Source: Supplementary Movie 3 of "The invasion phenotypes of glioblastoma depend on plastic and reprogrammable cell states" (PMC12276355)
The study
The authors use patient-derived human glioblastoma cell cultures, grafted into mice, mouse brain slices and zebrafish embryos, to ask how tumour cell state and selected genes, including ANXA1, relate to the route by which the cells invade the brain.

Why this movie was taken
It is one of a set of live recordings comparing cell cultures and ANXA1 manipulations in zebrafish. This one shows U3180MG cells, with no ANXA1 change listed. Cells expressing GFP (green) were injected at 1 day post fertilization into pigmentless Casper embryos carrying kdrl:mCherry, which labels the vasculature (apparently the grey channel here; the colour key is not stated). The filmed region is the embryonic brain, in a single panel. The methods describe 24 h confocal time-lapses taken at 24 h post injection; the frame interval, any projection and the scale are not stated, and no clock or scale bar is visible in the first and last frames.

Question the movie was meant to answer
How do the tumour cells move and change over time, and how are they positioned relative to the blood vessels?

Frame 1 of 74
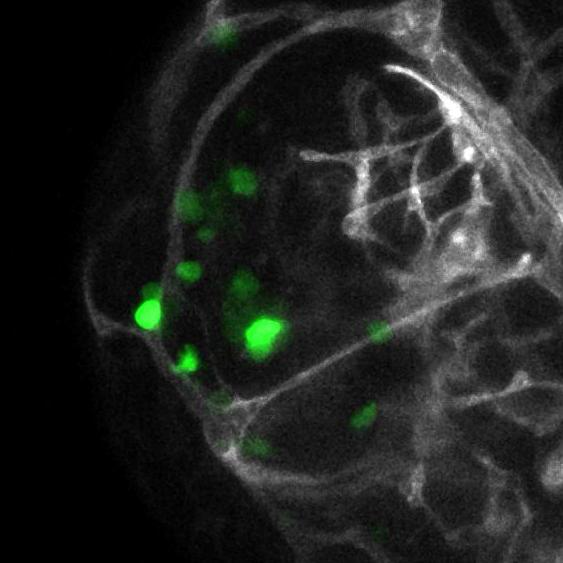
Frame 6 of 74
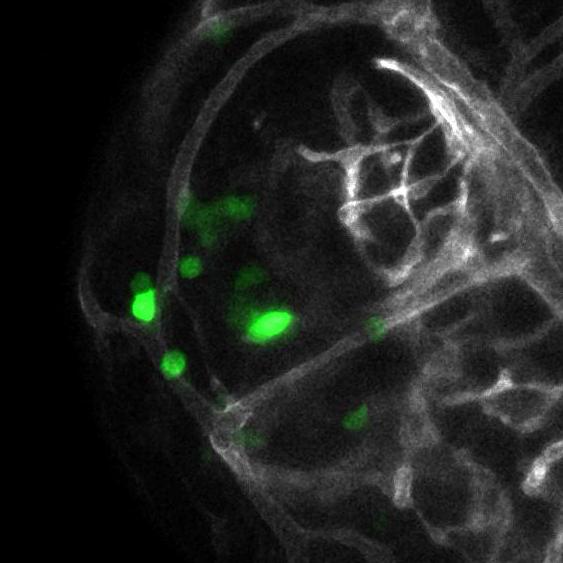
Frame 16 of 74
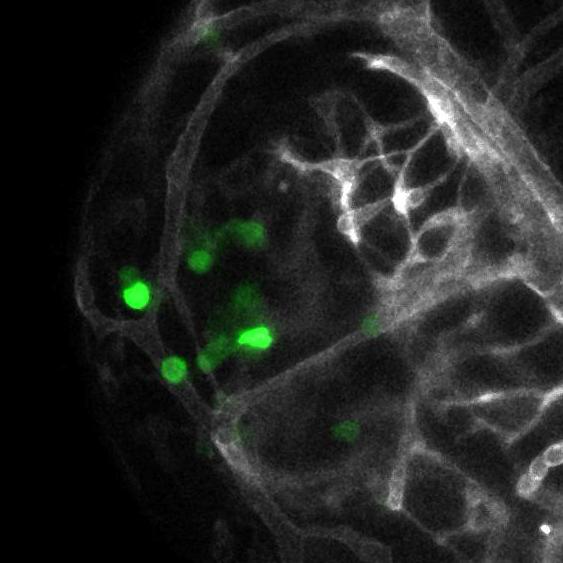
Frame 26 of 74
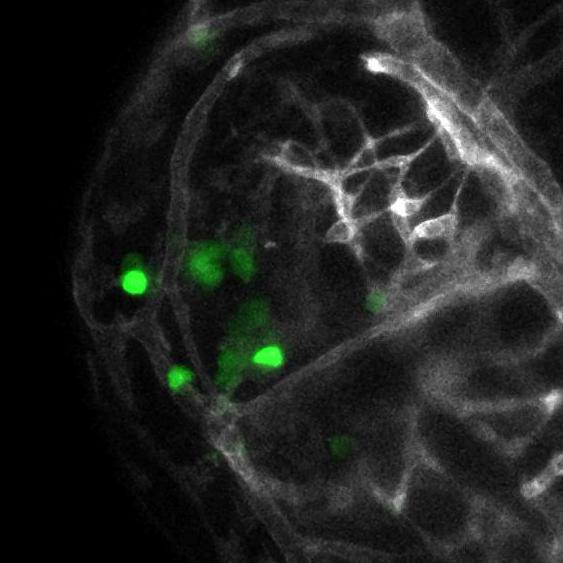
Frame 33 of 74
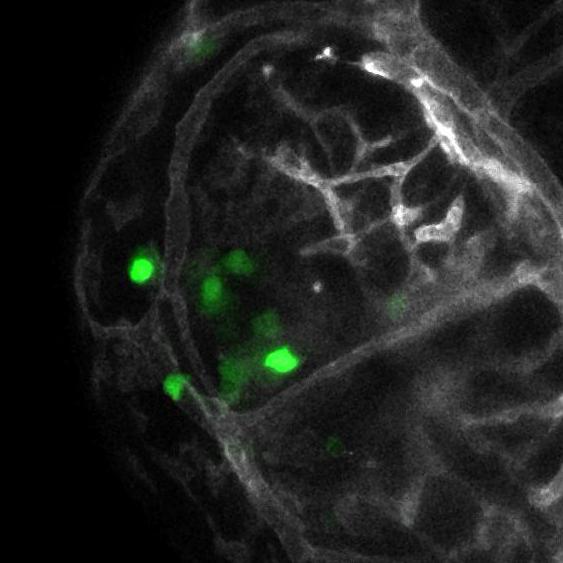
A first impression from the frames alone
Tumour cells inside the compartment converge separately on one vessel corner, while the isolated bright cell outside it stays put. Seen: the two faint inner cells, the brightest cell and its dim companions begin spread over the compartment and end crowded near the junction and oblique vessel. They keep compact shapes and lack long leading processes. The isolated bright cell outside the bordering vessel stays almost in place, and the outermost cell shifts only a little with its vessel. Whole-field drift would not separate the two groups. Inference: the cells may share a junction-derived cue, or they may be carried passively by growing tissue or by settling along a fluid-filled or meningeal space. The passive explanation deserves a test because rounded cells moving the same way could be mistaken for vessel-guided invasion.

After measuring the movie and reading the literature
Brain tumour cells gather along a moving vessel
In one zebrafish embryo, human brain tumour cells inside one vessel-bordered region crowd towards an oblique vessel that is itself moving, and the brightest of them hardly gets nearer to the corner where the vessels meet; why they move was not tested.

The tests that would separate active from passive movement cannot be run on this recording: it has no depth tracks, host nuclei, beads or ventricle label, and no stated orientation. What follows is one embryo in two dimensions.

Tumour cells inside one vessel-bordered midbrain region do crowd towards the oblique vessel. Median distance of their signal to it falls from 93 to 27 px, and to the corner from 113 to 66 px. Fading contributes an unknown share: bright green area across the field more than halves, and compartment area falls from 8284 px at frame 31 to 5921 at frame 71. Yet dim signal descends continuously in the kymograph, so fading is not the whole story.

Of five inside cells, only two could be followed separately to the end; the other three merged in tracking. Both end nearer the oblique vessel. Only one ends clearly nearer the corner: the brightest cell stays 66-80 px from it, 77 at the start and 70 at the end. A single junction target therefore fits poorly.

The landmark also moves. After frame 14 the vessel descends 87 px, a cell on it 83, a cell beyond it 84 and the brightest cell 100. Much of the brightest cell's travel is shared with its surroundings. Vessel-relative closure remains: 44 px for the brightest and 90 px net for the dim cell, most of the latter before frame 25 with little net closure afterwards. The isolated outside cell makes an excursion of about 40 px and returns, while the corner recedes from it.

I prefer a mixture of tissue carriage and passive sliding, as inference. Against it, tectal vessels did not close on the oblique vessel, and haze filled vacated tissue mostly long after cells left, so I found no visible pusher. Step correlations with the vessel are positive in 7 of 7 tracks, but frame jitter could cause that. Active approach remains possible.

The effect was not clearly repeated: 0 of 3 zebrafish movies opened. Movie 2, the only one measured, shows no aggregate closure; Movies 4 and 5 were inspected only.

Supplementary Fig. 12A already shows these cells at four times, including the brightest reaching the vessel, and 12B plots rising U3180 colocalisation from two embryos. I found no tissue-motion subtraction in the passages read. What is left is a caution for this embryo: some vessel approach is not cell travel. Labelled host nuclei with co-injected beads or fixed cells, tracked in 3D, would decide.

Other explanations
1. Active movement towards the vessel (about 30%). For: vessel-relative closure of 44 px (brightest) and 90 px (dimB, net); the paper plots rising colocalisation. Against: compact cells; dimB shows almost no net closure after frame 25; no tissue reference. Untested.
2. Junction cue (about 5%). For: green area as a group and dimB get nearer the corner (dimB). Against: the brightest cell does not (77 to 70 px); the outer-vessel cell stays about 60-68 px away to frame 60, then probably leaves.
3. Drift, rotation, focus change or loss of dim cells (about 10%, as the whole cause). For: most landmarks shift and bright green area more than halves. Against: dim signal descends continuously in the kymograph, and cells differ in movement relative to the vessel.
4. Gravity settling: a form of passive sliding, not separable; orientation is not stated, and the figure shows the embryo rotated relative to the movie.

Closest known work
Nearest: PMC12276355 (source, opened): same embryo, stills of the same cells and a colocalisation rise. Left as new: only the split between vessel movement and cell movement, in one embryo.
PMC4770147 (opened, keyword passages): glioma cells placed near the midbrain-hindbrain boundary of 36 hpf zebrafish, avoiding the ventricle; same kind of model; no convergence in passages read.
PMC10093412 (opened, one passage): breast cancer cells as a leptomeningeal model, injected into zebrafish ventricles; relevant to the fluid-space idea, different tumour.
Not opened, abstracts only: PMC4924994, ephrin-B2 and perivascular glioblastoma migration in mice; PMC7012982, vessel co-option review; PMC3419171, zebrafish midbrain vessels remodel at 1.5-7.5 dpf.
Six searches gave no report of passive carriage of xenografted cells; limited search.

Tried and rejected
- Phase correlation with fixed windows failed on a library argument; replaced by followed landmarks. The junction window disagreed with the visible corner shift, so the fitted oblique line was used.
- Automatic tracks of 3 of 5 inside cells merged, and outerV and hindB jumped late; those parts are not used.
- Haze front pushing the cells: threshold dependent (rho 0.23, 0.65, 0.78) and mostly late; not supported.
- My earlier wording that green area was nearly stable: too strong, given checks.
- Movie 2 as a replicate: aggregate distance unchanged.
- Not run, budget spent: shape measurement, manual tracking of dim cells, main figures, Movie 1 (mouse slice).

